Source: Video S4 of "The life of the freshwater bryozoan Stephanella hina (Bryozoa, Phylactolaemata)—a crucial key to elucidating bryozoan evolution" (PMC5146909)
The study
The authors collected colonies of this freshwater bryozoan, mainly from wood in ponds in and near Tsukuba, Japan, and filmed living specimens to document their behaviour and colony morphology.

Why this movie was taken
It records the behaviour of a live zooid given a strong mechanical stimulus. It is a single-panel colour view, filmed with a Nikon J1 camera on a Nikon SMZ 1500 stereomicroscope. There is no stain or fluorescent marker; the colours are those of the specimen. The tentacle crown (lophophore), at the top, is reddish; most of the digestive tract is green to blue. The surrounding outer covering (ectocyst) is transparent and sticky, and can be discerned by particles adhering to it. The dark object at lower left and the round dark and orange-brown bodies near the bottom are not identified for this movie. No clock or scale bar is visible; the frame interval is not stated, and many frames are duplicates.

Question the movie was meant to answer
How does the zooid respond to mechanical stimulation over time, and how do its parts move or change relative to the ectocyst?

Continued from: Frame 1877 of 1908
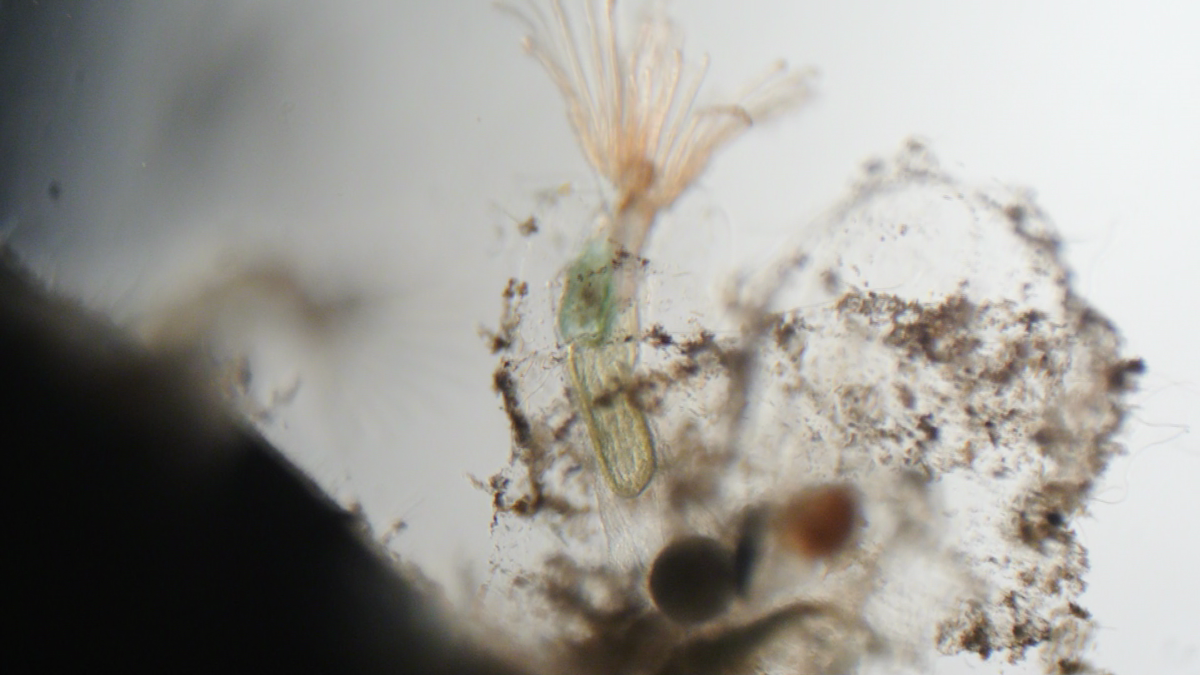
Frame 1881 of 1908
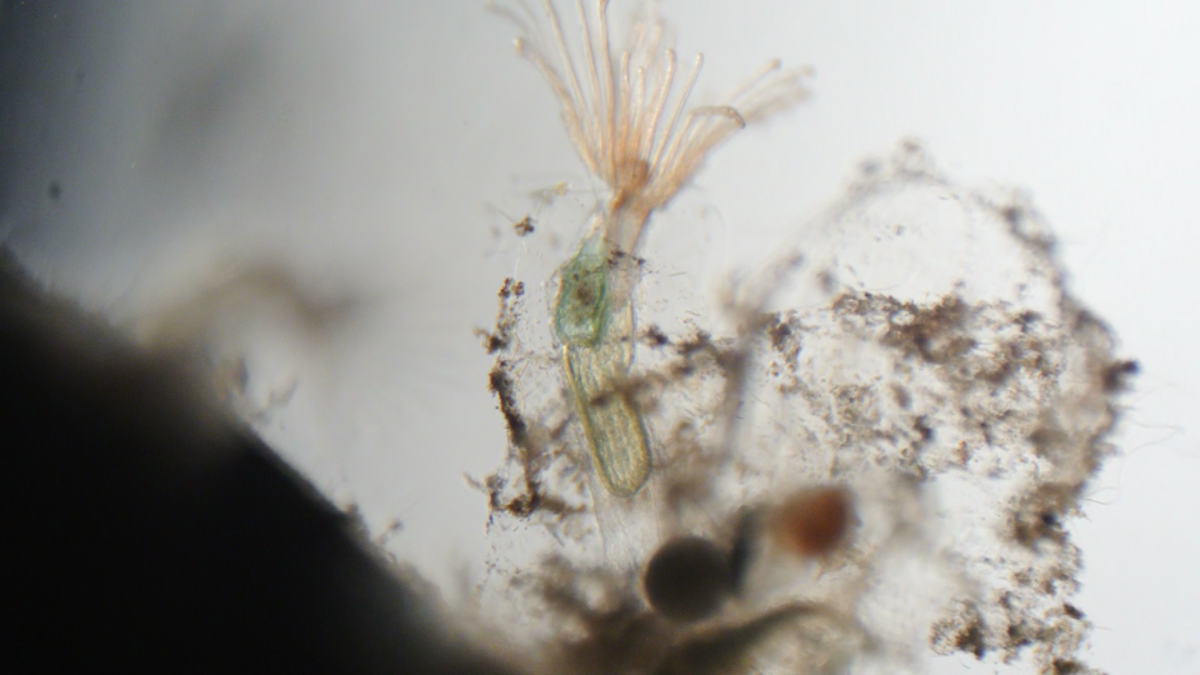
The zooid holds its recovered posture, with no withdrawal, further extension or change in spread over these four frames. Crown, gut, ectocyst particles and the round bodies below all shift slightly the same way, so the specimen or view moved as a whole. That small displacement does not set off the retractors.

Sharper focus on the polypide adds anatomy. The tentacles stand as separate, slender rods with the outer one still hooked, so its curl persists while its neighbours stay straighter. The green intestine shows a crisp edge around a compact dark mass, probably waste being packed into a pellet, and its slimmer look is probably a focus effect; some of the late broadening I reported may have been too. The stomach carries lengthwise stripes, which fit the internal ridges known from phylactolaemate stomachs. It has no travelling waist here, but four frames are too few to show a wave whose cycle took about 116.

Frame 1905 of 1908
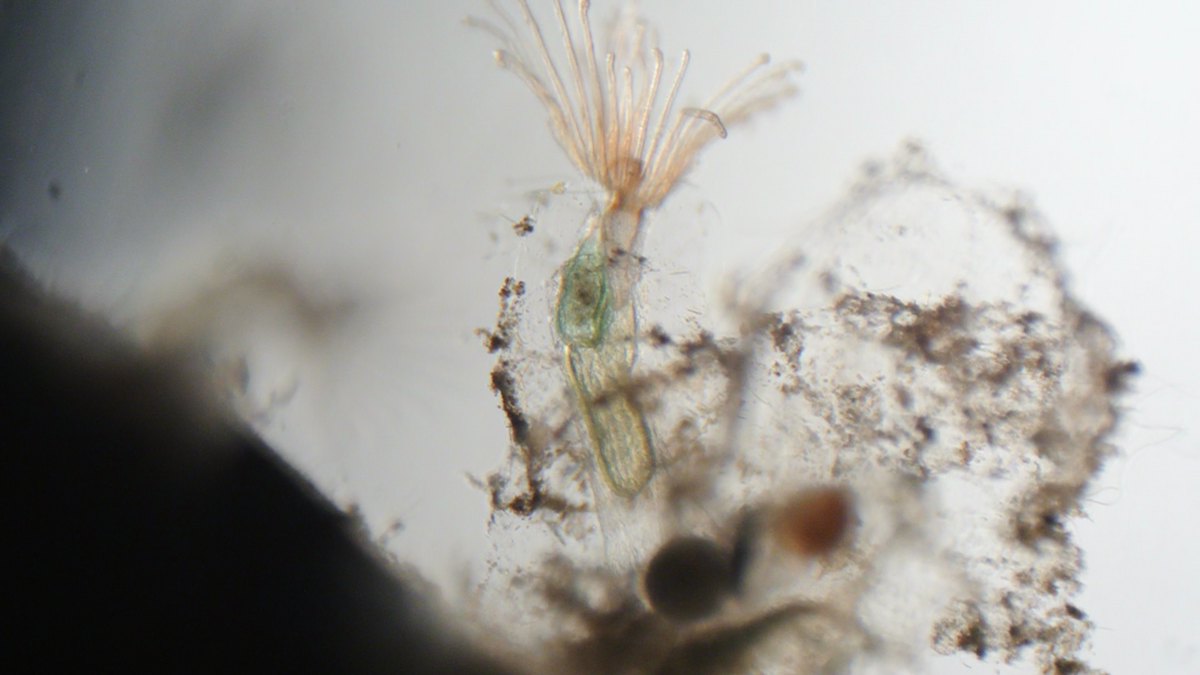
The zooid stays extended to the end of the movie and makes only a slight posture change: its crown leans gradually toward the side where the intestine lies, most at the tentacle tips and little at the crown base. The stomach's blind end shifts marginally the other way, while the neighbouring ectocyst particles keep their places, so the polypide pivots inside its covering. Slightly uneven retractor or body-wall tension could do this, though a weak water current on the spread tentacles would look similar.

The crown base neither sinks nor climbs appreciably, consistent with coelomic pressure and retractor tension being in balance. The outer tentacle stays hooked and swings with the crown. The intestine keeps its compact dark contents, and no contraction wave is clear in the stomach.

The zooid thus ends as it began, outside a largely stationary ectocyst after two rapid withdrawals and two slow re-extensions. Whether it is feeding again remains unresolved.

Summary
A *Stephanella* zooid balances fast retraction against slow extension. In this species, retractor muscles run from the attached base to the crown and gut (PMC7654017), and in phylactolaemates body-wall muscles raise coelomic pressure to push the polypide (crown plus gut) out (PMC7317743); neither force is directly visible here.

The zooid began extended, with its crown fanned, a wave in its stomach, and no response to a first probe pass (frames 1–117). Between 117 and 153 it tolerated a second approach, then withdrew fully within four frames at a third, sweeping one. The closed crown began to creep out about 20 frames later, rose clearly by 541, began opening before 781 and was fanned again by 989. A disturbance just before 1017 shook the animal and briefly dipped the crown without full withdrawal, and stomach waves kept their pace.

Just before 1169 the probe came close to the crown base without effect; between 1169 and 1197, with its tip over the crown base, the zooid withdrew again, within four frames. It was creeping out about 30 frames later, had clearly risen by 1649 and was fanned by 1877, about as soon as after the first escape. It stayed extended to 1905. Except while the probe pushed or shook it, the trunk ectocyst kept its particles largely in place.

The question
The zooid answers strong stimulation by pulling crown and gut together into the base of its covering within a few frames, tentacles bundled tips outward. It then re-extends over hundreds of frames, starting almost at once as a very slow creep, with fanning overlapping the later rise. The polypide slides within the ectocyst, which stays behind; its vacated upper part sags and is propped up again. Compare frames 1, 153, 285 and 989, then 1169, 1197, 1405 and 1905.

The movie answers clearly for the sequence and relative movement, but only partly for mechanism and timing: muscles, fluid pressure and exact contact are unresolved, and unknown frame intervals with duplicates prevent true speeds.

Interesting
1. The escape response appears to be gated. The zooid tolerated two early passes, the shaking before 1017 and the probe near the crown base just before 1169, but withdrew at a fast sweep across the crown and when the probe overlay the mouth region. Force, contact, site or summation could set the gate. Confidence is moderate, because contact and force are unknown. Calibrated touches at defined sites, with varied intervals, would test this.

2. Stomach contractions recurred about every 116 frames, and the spacing was unchanged across the disturbance before 1017, so gut rhythm may be partly independent of escape control. Confidence is high for the rhythm, moderate for its surviving shaking, and low for independence from full escape. After the first recovery a clear wave appeared only about 750 frames after the pull; the movie ends about 730 frames after the second, so the lack of one there is not informative. Timed filming before and after touch, with and without the ganglion, would help.

3. An outer tentacle curled alone after both recoveries and partly relaxed between 1017 and 1169. This suggests individual muscle control, as each tentacle has its own lengthwise muscle bands (PMC7654017), though drag or damage is possible, and whether it was the same tentacle is uncertain. Confidence is moderate. Tracking tentacles in still water would test it.

